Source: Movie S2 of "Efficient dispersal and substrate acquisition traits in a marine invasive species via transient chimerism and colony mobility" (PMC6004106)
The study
The authors place cut fragments (ramets) of D. vexillum colonies from a New Zealand marina side by side, follow them by photography, and ask how genetically different colonies interact.

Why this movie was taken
It is one of two time-lapse records made for finer time resolution than daily stills. It shows an allogeneic pair, ramets from colonies H and L; which fragment is which is not stated. Pieces of about 1 cm² were tied with cotton thread to a vertical glass slide, growing edges about 1 mm apart, in flowing seawater. The camera was outside the tank. Ordinary colour images, one view, no stain: zooids are mustard-coloured and sit in a common tunic, which looks translucent where zooids are few. Images were taken every 5 min over about 10 days; the file may skip or repeat images, so use the printed clock (1 May 2015 15:54 to 11 May 14:24). A ruler is visible at the top; its units are not stated. The threads serve as landmarks.

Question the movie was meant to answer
When fragments of two different colonies are placed edge to edge, how do they interact, and what happens to the shape and position of each over time?

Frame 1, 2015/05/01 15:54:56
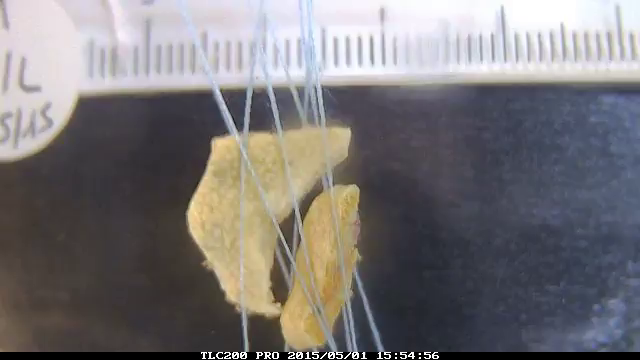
Each fragment is a piece of a D. vexillum colony: many tiny filter-feeding zooids, produced asexually by budding, embedded in a shared tunic of cellulose-rich matrix. The tunic is living tissue. In ascidians it contains wandering cells, and some didemnids also have contractile tunic cells, so a colony can heal, spread or change shape as a unit. Didemnid zooids are not known to share a colony-wide blood circulation like that of Botryllus, so any meeting between colonies would probably be negotiated in the tunic and its surface epithelium.

The experiment asks whether two genotypes fuse, reject, overgrow, ignore or avoid each other. In other colonial ascidians, allorecognition usually decides this after contact.

At this point the ramets are still two separate, recently handled pieces. The larger one keeps straight sides, sharp corners and some ragged margin, as expected before wound healing rounds off the tunic. Its mottled, paler surface suggests zooids spread through a thin sheet, while the smaller ramet is denser and thicker, or perhaps curled. A gap separates most of their facing edges and narrows to near or actual contact at one end. No fusion or reaction is visible. The threads hold both against the glass and mark their starting positions.

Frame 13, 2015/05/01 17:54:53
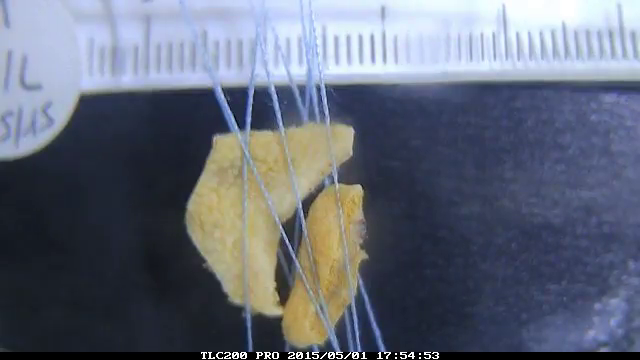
Neither colony has visibly reorganised in these two hours. Both ramets keep their cut corners and ragged margins, and the gap between them has the same shape, still closing to near or actual contact at one end. The slight displacement of the tissue is matched by the threads and ruler, so it is not colony movement. The deeper colour and weaker mottling appear only with the late change in lighting, and cannot be read as zooids contracting or redistributing.

The stillness argues against a rapid, large-scale contraction after cutting or an immediate withdrawal from the neighbour. It says little about recognition itself, because touching is not certain and the cut faces may not yet have an intact surface. Wound repair has probably begun below what this view resolves, with tunic cells gathering at the cuts and epithelium starting to re-cover them. Reshaping by growth, budding or slow tunic contraction would be expected to take longer than this.

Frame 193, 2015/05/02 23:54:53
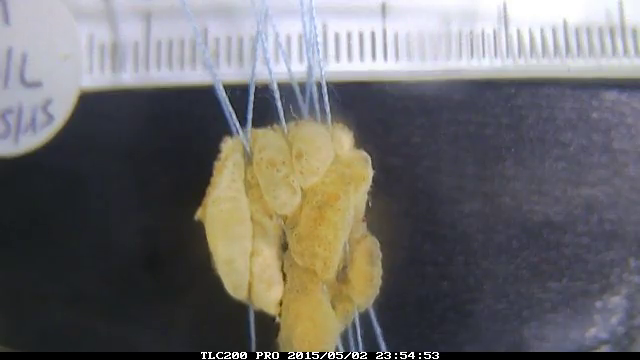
Both colonies are remodelling their tunics, and the gap between them has largely closed. The smaller ramet moves first: within about five hours it broadens toward its neighbour, exposing translucent tunic around a zooid-dense ridge. That is fast for budding, so it is more likely a cut, curled piece relaxing and swelling, which supports the earlier suggestion that it was curled.

The larger ramet changes more slowly. Its outer side draws inward, its mottled sheet becomes smoother, and it bulges into rounded lobes between threads that now lie in deep grooves. Tunic contraction and thickening against the ties probably explain this better than net growth. Small dark pores become clearer on both ramets, probably siphons or shared cloacal openings reopening as pumping resumes.

The colonies now abut or overlap along their upper facing edges, while a narrow slit persists lower down. At 16:24 and again at 19:24 on 2 May the smaller ramet briefly tightens: its facing margin draws back, the slit widens and threads show, and it largely relaxes within about an hour. It can therefore contract as a unit, and it is not bound to its neighbour along the slit. The border stays traceable, with no visible fusion or obvious dead zone, but apposition in this view does not prove tissue contact.

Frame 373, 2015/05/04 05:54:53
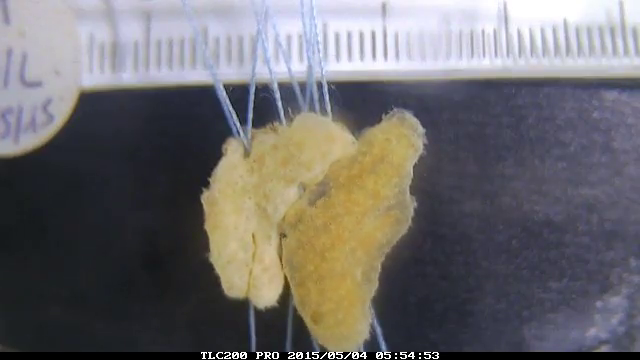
Each colony is knitting its own lobes together, yet the two remain separate from each other. In the former smaller ramet, now at least as large in view, the ridge, lower lobe and side lobe flatten into one sheet. The side-lobe cleft narrows, and its seam fades within roughly 5-10 hours of closing. The neighbour's upper lobes also merge, burying threads. Tunic healing between self surfaces probably explains this, and it makes the persistent border between colonies more telling: contact without visible fusion. Around 14:54-15:24 on 3 May the denser colony's lower margin draws back, opening a slit that exposes a thread, and returns within about an hour. This brief contraction shows that the two tunics were not joined there, although they had looked closed.

The denser colony also spreads away from its neighbour. Its upper tip extends several small ruler divisions over bare glass behind a translucent, zooid-poor fringe, while its lower end shifts outward, uncovering a thread. Unfolding and tunic spreading probably contribute more than budding.

At the border, the neighbour's overlapping lobe tip shrinks back and a greyish, zooid-poor patch appears in the denser colony. It may be newly uncovered thin tunic or local zooid loss; rejection is possible but not shown.

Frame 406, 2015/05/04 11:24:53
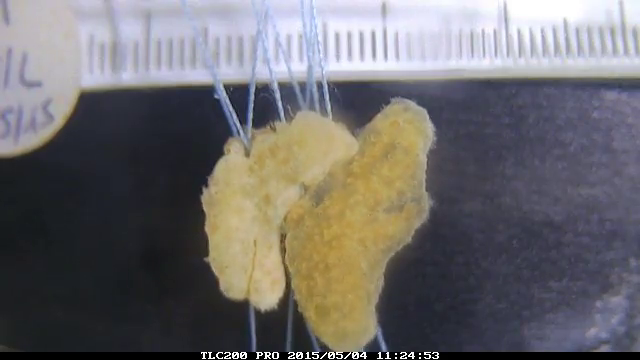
The denser colony keeps spreading over bare glass, mainly away from its neighbour. With the ruler steady, its upper tip and upper outer flank each advance by roughly one small division in five and a half hours, led by a translucent, zooid-poor rim. The notch in its outer flank fills out. Its zooid clusters also look more distinct, as if the same zooids were being spaced through a thinning sheet. Unfolding and tunic remodelling probably still drive this, since budding alone would be slow to do so.

A second greyish, zooid-poor patch opens near this free outer flank, far from the other colony. This weakens the rejection reading of the border patch, which persists without clear enlargement: stretched thin tunic can explain both, though local zooid loss remains possible.

The neighbour barely changes, and its upper lobe still abuts or overlaps the denser colony without visible fusion. Lower down, the denser colony's edge shifts slightly outward and the slit widens a little, too little to call active retreat.

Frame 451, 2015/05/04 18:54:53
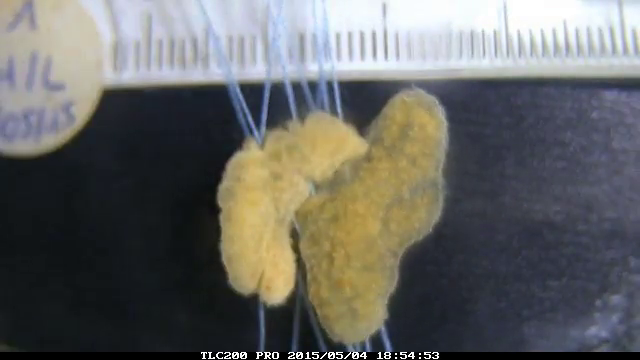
Both colonies keep remodelling separately, sealing their own surfaces without joining each other. In the less dense colony, the cleft between its two lower lobes closes progressively from the inner end and loses more than half its visible length, while the ragged outer margin rounds off. This is probably tunic joining to self tunic, as in the earlier lobe mergers. No comparable joining appears at the border with the other genotype.

From about 11:54 to 16:54, small pale rings with dark centres stand out across the denser colony, and dark pores dot its neighbour. These are probably open siphons, so zooids are likely to be pumping while the tunic reshapes; the light also improved, so they need not have opened just then. The denser colony's upper tip advances gradually by nearly one small ruler division. The greyish patch on its free flank is still distinct at 16:24 and merely blurs when focus softens, so it cannot be called transient.

Along the middle of the border a small opening appears before 16:54, but the main widening of the lower slit, and the upward shift of the lower end, coincide with an abrupt shift of the slide between 16:54 and 17:24. Active withdrawal is therefore possible but unproven. The upper lobe still abuts or overlaps its neighbour.

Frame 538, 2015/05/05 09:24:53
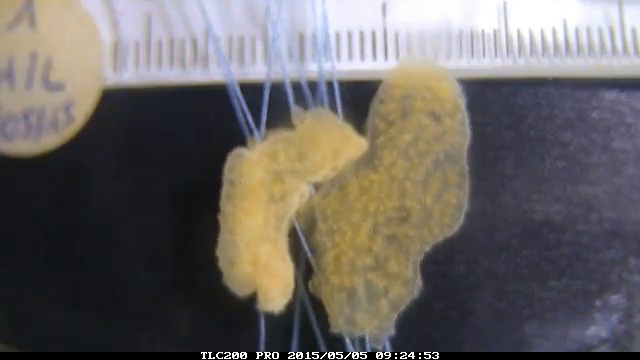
The formerly denser colony is now moving as well as thinning: it spreads away from its neighbour while its facing margin pulls back. Its upper tip gains about two small ruler divisions and its outer flank nearly as much, steadily overnight. Its zooid clusters stand apart in translucent tunic, and its lower end is clear enough to show threads through it. This looks like existing zooids being carried in a remodelling, spreading tunic; budding may add to it but is not resolved.

Along the middle of the border, the same margin recedes by roughly one division, exposing a diagonal thread and leaving a dim, thin strip. Ruler and threads are nearly steady, so slide movement cannot explain this, and active withdrawal is now better supported. Avoidance of the other genotype is plausible, but directional spreading could also drag the rear edge.

The more compact neighbour mostly stays put, but it is not passive. From about 05:24 its outer margin draws in by roughly two-thirds of a division and its surface puckers; by 07:54 it has relaxed, with a smooth translucent rim. Such a reversible tightening points to contractile tunic or zooids. Its lower cleft closes to a notch, and a small knob emerges between its upper threads. Its upper lobe still abuts or overlaps the other colony, without visible fusion or dead zone.

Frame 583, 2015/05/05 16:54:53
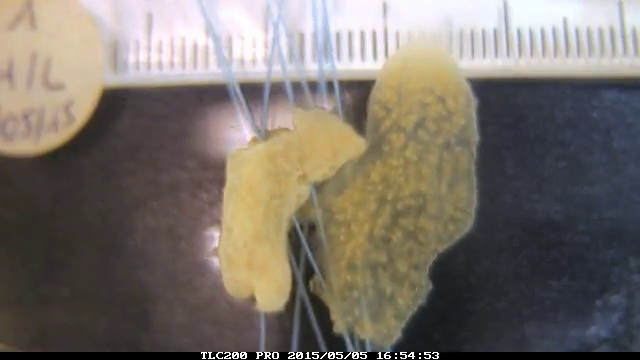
The spreading colony keeps shifting its tissue away from its neighbour, advancing at its free side while thinning and retreating along the middle of the border. With the ruler nearly steady, its upper tip gains about one and a half small divisions and its outer flank somewhat less than one. Behind this front, zooid clusters sit farther apart, and clusters that can be followed from image to image drift outward or toward the tip, many by about one division. Existing zooids are thus being carried in a remodelling tunic; new budding is not needed to explain this shift. The tip looks smooth where it crosses the white ruler, but pale zooids would be hard to see there.

On the facing side, a second diagonal thread gradually emerges and the strip beside it becomes greyer and poorer in zooids. A small tag of tissue lags at the lower facing edge. Such uneven retreat further supports withdrawal, but forward spreading dragging the rear could look the same.

The compact neighbour ends almost unchanged, and its paler, more opaque look follows the lighting. Around 13:24 its outer margin briefly draws in by well over half a division and relaxes within about an hour, a second reversible tightening. Its cleft persists as a notch. Its upper lobe still touches or overlaps the other colony, without visible fusion or dead zone.

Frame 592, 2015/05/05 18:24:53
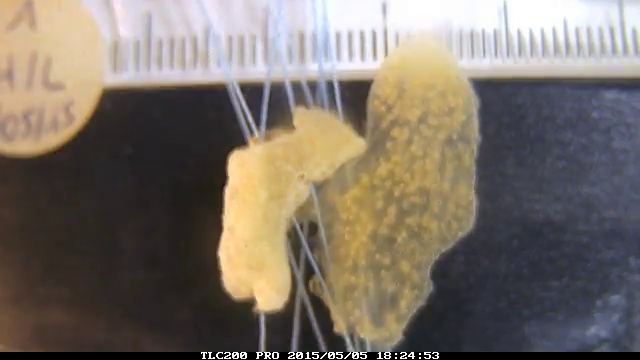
The spreading colony continues its slow advance, and neither colony shows a new reaction over this hour and a half. Its upper tip gains at most a fraction of a small ruler division, about what the earlier pace predicts, while its outer flank and facing margin hardly move. This fits gradual tunic remodelling rather than a sudden contraction. The zooid clusters look more distinct, but the lighting changes too, so this cannot be read as further spacing or new budding.

The tissue tag at the lower facing edge stays in place and the threads along the border are no more exposed, so withdrawal there is too slow or too intermittent to see at this interval. The compact neighbour keeps its shape and lower notch; its strikingly pale outer side appears with the late lighting change and is not evidence of tissue death or zooid contraction. Its upper lobe still touches or overlaps the other colony, with no visible fusion or dead zone.

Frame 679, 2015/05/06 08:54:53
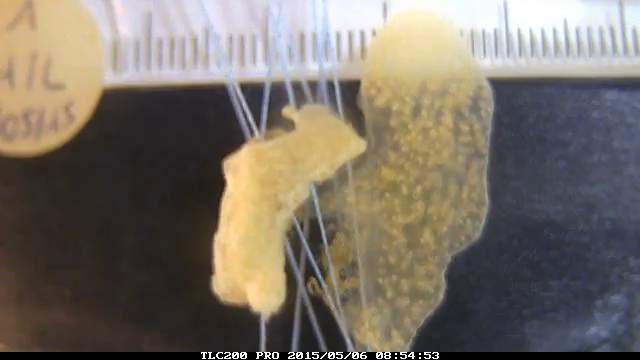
The spreading colony is still shifting away from its neighbour, and its trailing edge is now coming apart. With the ruler nearly steady, its upper tip gains about two small divisions overnight and its outer flank about one. Zooid clusters followed through the night move with it, mostly by one to three divisions toward the free side and the tip, so the front advances by carrying existing zooids in the tunic rather than mainly by budding. Over the white ruler the zooids are too pale to judge.

On the facing side, another thread gradually shows through thinning tissue. From about midnight a brownish patch becomes distinct near the lower edge, and by morning dark gaps separate it into strands, while the older tag stays put. The colony is probably leaving behind tissue snagged on threads or attached to the glass. Local zooid degeneration or rejection could also contribute, but the damage lies away from the remaining contact.

The compact neighbour extends its upper knob into a small hook, showing that its tunic still remodels locally, and its outer margin tightens slightly and briefly near 03:24. Its lobe tip still touches or overlaps the other colony, without visible fusion.

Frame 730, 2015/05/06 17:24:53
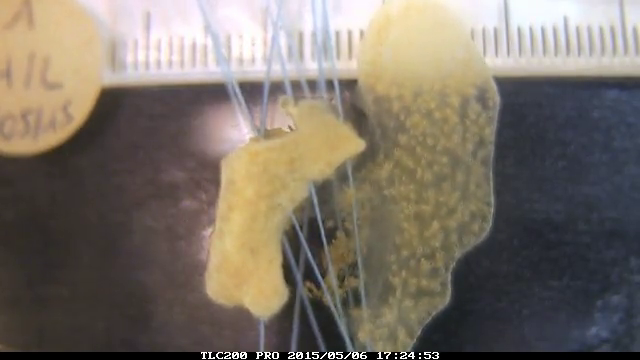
The spreading colony keeps travelling away from its neighbour while thinning behind. With ruler and threads nearly steady, its tip gains almost one small division, reaching the limit of view, and its outer flank about half. Along its facing side, the strip between the bulk of the colony and the snagged strands gradually turns greyer and poorer in zooids. The strands stay put, increasingly isolated. Zooids have probably been carried forward with the remodelling tunic, though local loss could look similar.

The compact neighbour is not inert. Its lower end slowly widens by roughly half to one division, mainly after 13:24, and its upper outer corner smooths, probably by tunic relaxation or slight growth. It does not pursue the retreating margin. Its lobe tip still meets or nearly meets the other colony's now greyish edge, without visible fusion.

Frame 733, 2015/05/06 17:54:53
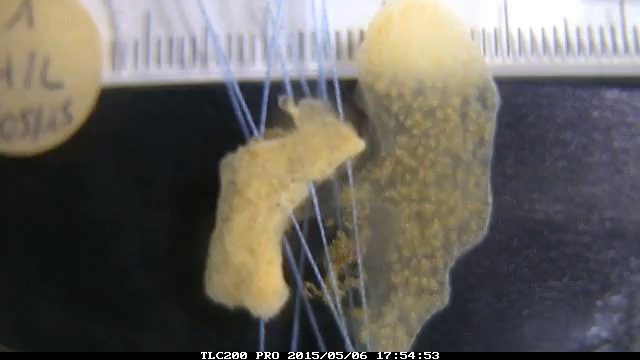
Neither colony visibly moves or reshapes in this half hour, as expected if tunic remodelling continues at its earlier pace of about one small ruler division over several hours. The spreading colony's tip and outer flank hold their positions, the snagged strands stay among the same threads, and the compact neighbour keeps its hook, lower notch and outline. Its lobe tip still meets or nearly meets the other colony, without visible fusion.

The loss of glare makes the anatomy easier to read. Faint zooid-like mottling now shows within the part of the spreading colony that lies over the ruler, so zooids probably travel close behind the advancing margin. The grey strip behind the facing edge stands out more sharply, but this comes with the lighting and is not evidence of sudden zooid loss. The compact colony's rougher surface likewise cannot be read as contraction or a response to its neighbour.

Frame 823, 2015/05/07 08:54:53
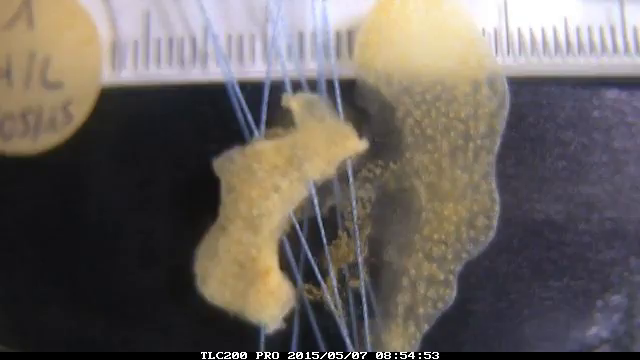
The spreading colony keeps shifting its zooids away from its neighbour, and its facing side is becoming two separated windows of nearly zooid-free, translucent tunic. With ruler and threads steady, its outer flank gains about two-thirds of a small division overnight. The inner edge of its zooid field recedes further, widening the old grey strip and opening a second grey patch beside the neighbour's lobe tip. A narrow bridge of zooids still links the colony to the snagged strands, suggesting local anchorage holds some tissue back. Zooids are probably carried with remodelling tunic. The new patch lies at the last near-contact, so local zooid loss through rejection cannot be excluded, but clearing far from that point favours withdrawal.

Around 23:24-23:54 its zooids briefly look smaller and closer and its outer margin pulls in, relaxing by about 00:54. The compact colony's margin draws in slightly over the same hour, so a shared disturbance is possible.

The compact neighbour is now plainly reshaping. Its lower end swells outward and downward by about one division while its waist narrows, its outer corner is drawn into a point, and its upper hook uncurls late. Tunic contraction and relaxation in different regions probably explain this. Its lobe tip grows only a tiny nub; no fusion is visible.

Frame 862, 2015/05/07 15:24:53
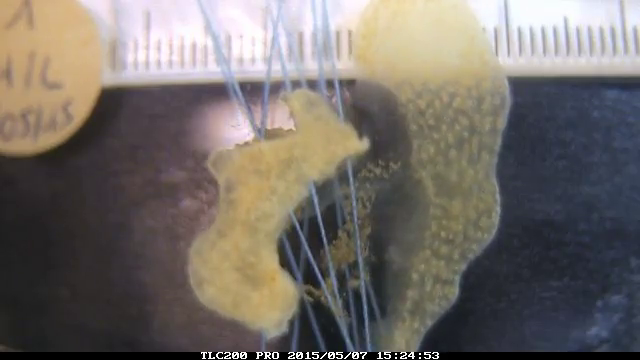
The spreading colony is losing its last visible zooid link to the tissue snagged on the threads. The narrow bridge fades gradually over these hours into scattered brown flecks, and the two grey windows join into one nearly zooid-free strip. The inner edge of its zooid field recedes by up to about one small ruler division beside the old bridge, yet its outer flank barely advances. Forward spreading dragging the rear is therefore a weaker explanation here: zooids are probably being drawn together within remodelling tunic, or the bridge zooids are degenerating. Abandonment of anchored tissue fits both; rejection cannot be excluded. Around 10:24-10:54 the zooids briefly shrink to small bright points and the margin pulls in, recovering by about midday, another short, reversible tightening.

The compact neighbour keeps reshaping on its own side. Its lower end swells outward by roughly half a division, away from the other colony, its uncurled hook fills into a rounded knob, and a thin translucent rim shows at its outer corner, probably tunic relaxation and spreading. Its lobe tip keeps the tiny nub but does not follow the retreating zooids, and no fusion is visible.

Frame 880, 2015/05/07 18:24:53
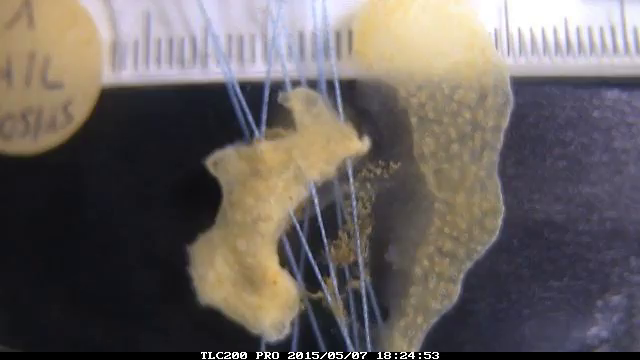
The spreading colony's trailing side changes little over these three hours. With ruler and threads nearly steady, the inner edge of its zooid field recedes by only a fraction of a small division beside the old bridge, and its outer flank gains about as little. Along part of this inner edge a fine, pale line separates the zooids from the grey strip. It is not new: a fainter version was already there in the morning, and it now extends farther or is simply clearer. It may be a margin where tunic is being sealed off or a fold in thinning tunic. The brown flecks and snagged strands stay in place, consistent with abandoned tissue, but whether their zooids are dead cannot be seen.

The compact neighbour essentially keeps its shape, including its pointed outer corner, narrow waist and swollen lower end. Its paler, rougher surface arrives with the late lighting change, so it is not evidence of contraction. Its lobe tip does not follow the retreating zooids, and no fusion is visible.

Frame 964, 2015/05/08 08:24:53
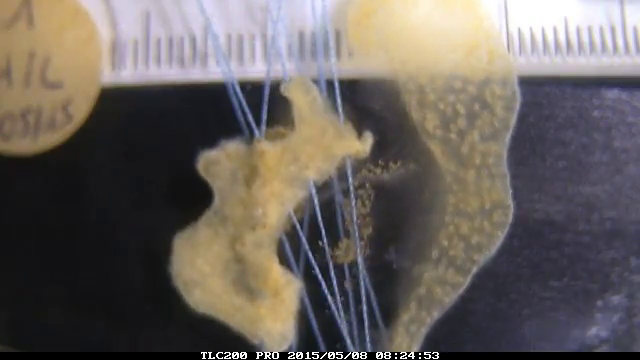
The spreading colony resumes its retreat after only a short pause. With the ruler steady, its zooid field recedes by about one small division along mid-border while its outer flank gains somewhat less. The fine pale line persists and shifts with the zooids, making a sealed or folded tunic margin more likely than a focus effect.

The tissue it left behind is breaking down. A lower strand reaching toward the compact neighbour comes loose within about two and a half hours, crumples, and is reduced to a remnant on a thread by about midnight, while the brown patch later shrinks. Dead zooids and weakened tunic are probably being washed away, although cell death itself is not visible.

The compact colony now spreads too, away from the border: its lower end advances outward by about one and a half divisions, and its pointed corner rounds into a lobe. A greyish hollow deepens in the lower lobe, probably tunic thinning or folding as the sheet stretches, though local zooid loss is possible. Its lobe tip curls, without following its neighbour.

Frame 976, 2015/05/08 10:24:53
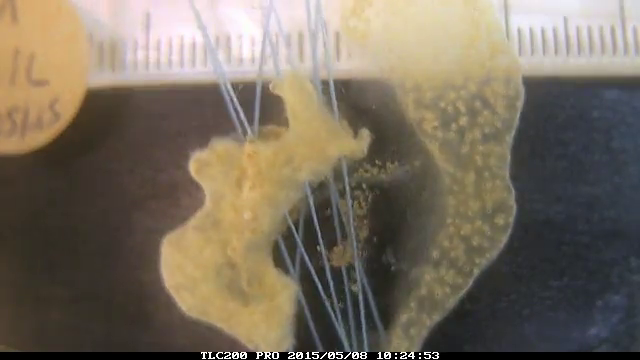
Neither colony visibly reorganises in these two hours, which fits tunic remodelling that has been covering about one small ruler division over many hours. Until 09:54 the spreading colony's zooid field, its fine pale inner line and its outer flank hold their positions. The compact colony's lower lobe creeps outward by at most a sliver. The larger outward displacement of both colonies by 10:24 is shared by the threads and label, so the slide probably moved relative to the camera; it is not renewed spreading.

The brown flecks and the patch on the threads also stay, so the breakdown of abandoned tissue is intermittent: the loose strand went within hours, while better-anchored remains persist.

The change in light shows that the compact colony's dark central groove is largely surface relief, since it becomes a bright seam without any change in outline. Its lower hollow remains but looks shallower, which makes a fold or thin tunic somewhat likelier there than zooid loss. Its curled lobe tip stays put, still without visible fusion.

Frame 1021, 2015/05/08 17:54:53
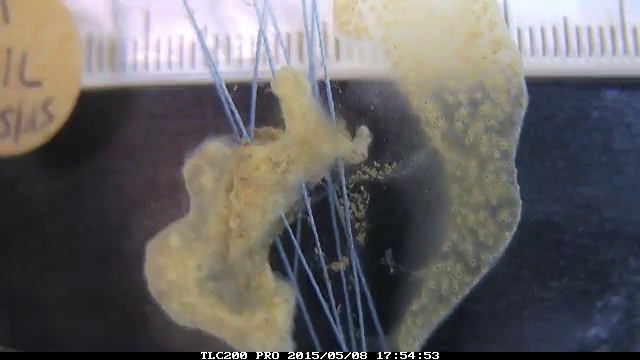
The compact colony is now the more active one, spreading its tunic away from the border and thinning as it goes. Its lower lobe gains roughly one small ruler division beyond the slight thread shift, and its outer corner about half. Greyish areas gradually enlarge in the lower hollow and appear in the outer corner before the late lighting change. This favours stretched, thinner tunic over a simple fold, though local zooid loss remains possible. Its upper hook fills into a blunt finger, while its lobe tip rounds up without following its neighbour.

The spreading colony's outer flank gains about half a division, but its inner zooid edge barely recedes. Dark centres now show in many of its zooids, probably open siphons. They become clear as the view sharpens with a small slide shift near 16:24, and similar rings were visible on 4 May, so this is no sign that pumping has just resumed.

Most of the brown patch on the threads disappears between about 11:24 and 14:24, leaving fragments while other flecks persist. Even anchored remains are thus breaking up, probably decaying and washing away. No fusion is visible.

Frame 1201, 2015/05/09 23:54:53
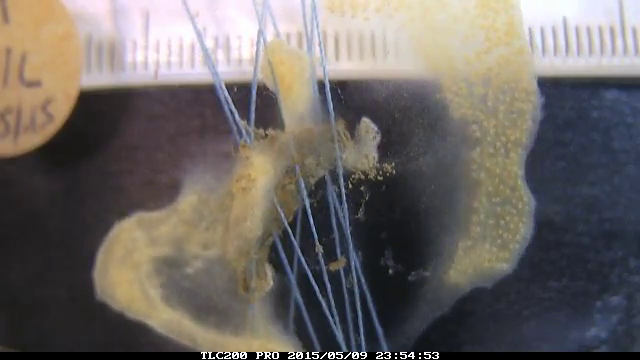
The compact colony is now leaving the border too, and splitting as it goes. Its lower lobe advances steadily outward by about four small ruler divisions, while its hollow widens into a zooid-poor window ringed by a zooid-rich band. Zooids are probably carried outward in remodelling tunic, although loss inside the window could contribute. The upper finger extends the opposite way and its base becomes translucent, leaving its zooids nearly cut off. The outer corner empties to haze, and the lobe tip greys in place, like tissue left by the other colony.

The first spreader's outer flank gains one to two divisions, its inner zooid edge recedes further, and from about 03:54 its lower tail clears upward into translucent tunic. Twice it tightens as a whole: near 11:54 on 9 May, recovering within about an hour, and again within the half hour before 23:54. Each time its zooids lose their dark centres and look smaller and closer, and its outer margin is pulled in by about half a division, suggesting siphon closure and colony contraction. The compact colony shows no matching change, so a disturbance common to both is less likely; the cause is unknown.

Divergent retreat fits mutual avoidance, but movement away from threads or wounded tissue remains possible. No fusion is visible.

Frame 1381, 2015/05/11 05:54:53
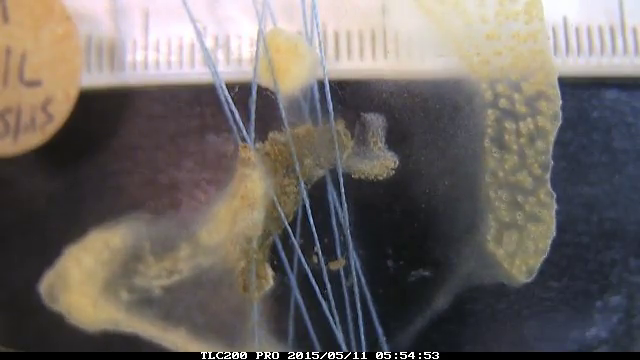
Both colonies keep migrating apart, and the compact one is now breaking into separate zooid groups. Its lower lobe advances steadily outward by about five small ruler divisions, while the zooid-rich band linking it to the thread-bound core thins and breaks, leaving a shrinking islet in translucent tunic. Beside the threads, a pale, zooid-dense wedge leans outward from the core, which turns browner and granular. Zooids are probably carried outward or regressing there; both could contribute. The upper finger rounds into a knob joined only by haze, its zooids apparently separated. The lobe tip turns greyer, suggesting degeneration of abandoned tissue.

In the first spreader, flank and inner zooid edge both shift outward by about two divisions, so the zooid field is relocating rather than simply widening. A zooid-poor tail trails from its lower end. Its siphon-like dark centres are back by 00:54 on 10 May, an hour after the last tightening. Three more tightenings follow, near 10:24 and 19:54 on 10 May and 04:54 on 11 May, each relaxing within about an hour, so they are repeated, reversible contractions at intervals of roughly nine to twelve hours. The compact colony shows none at those times, which suggests a cause within the colony or beside it.

Mutual avoidance still fits, but without a self-paired control, escape from threads or wounds remains possible.

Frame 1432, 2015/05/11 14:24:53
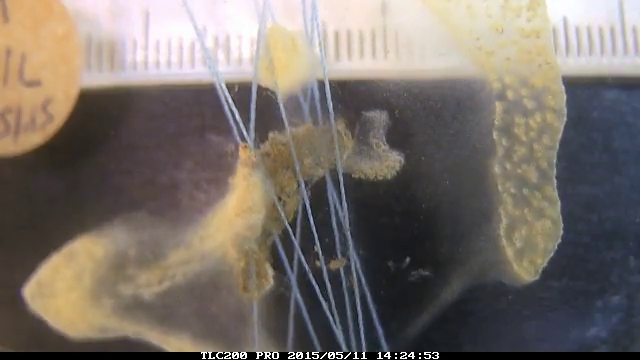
Both colonies finish the record still moving apart, so this is sustained relocation rather than a brief response to contact. The compact colony's lower lobe advances steadily by roughly one and a half small ruler divisions against steady threads, and narrows to a zooid-dense point. Its islet stays near its old position while the clear tunic between them widens. The outer zooids are therefore probably carried forward in remodelling tunic, leaving the islet to thin or regress.

The first spreader's inner zooid edge and outer flank both shift outward by about two-thirds to one division, keeping the zooid field compact and trailing a haze of nearly empty tunic. The brown, granular core and grey lobe tip remain among the threads, probably degenerating, though zooid death is not resolved.

The colonies met or overlapped, never visibly fused, and vacated their border, with the second leaving days later. Mutual avoidance fits, but this movie alone cannot separate allorecognition from escape from threads, wounds or decaying tissue.

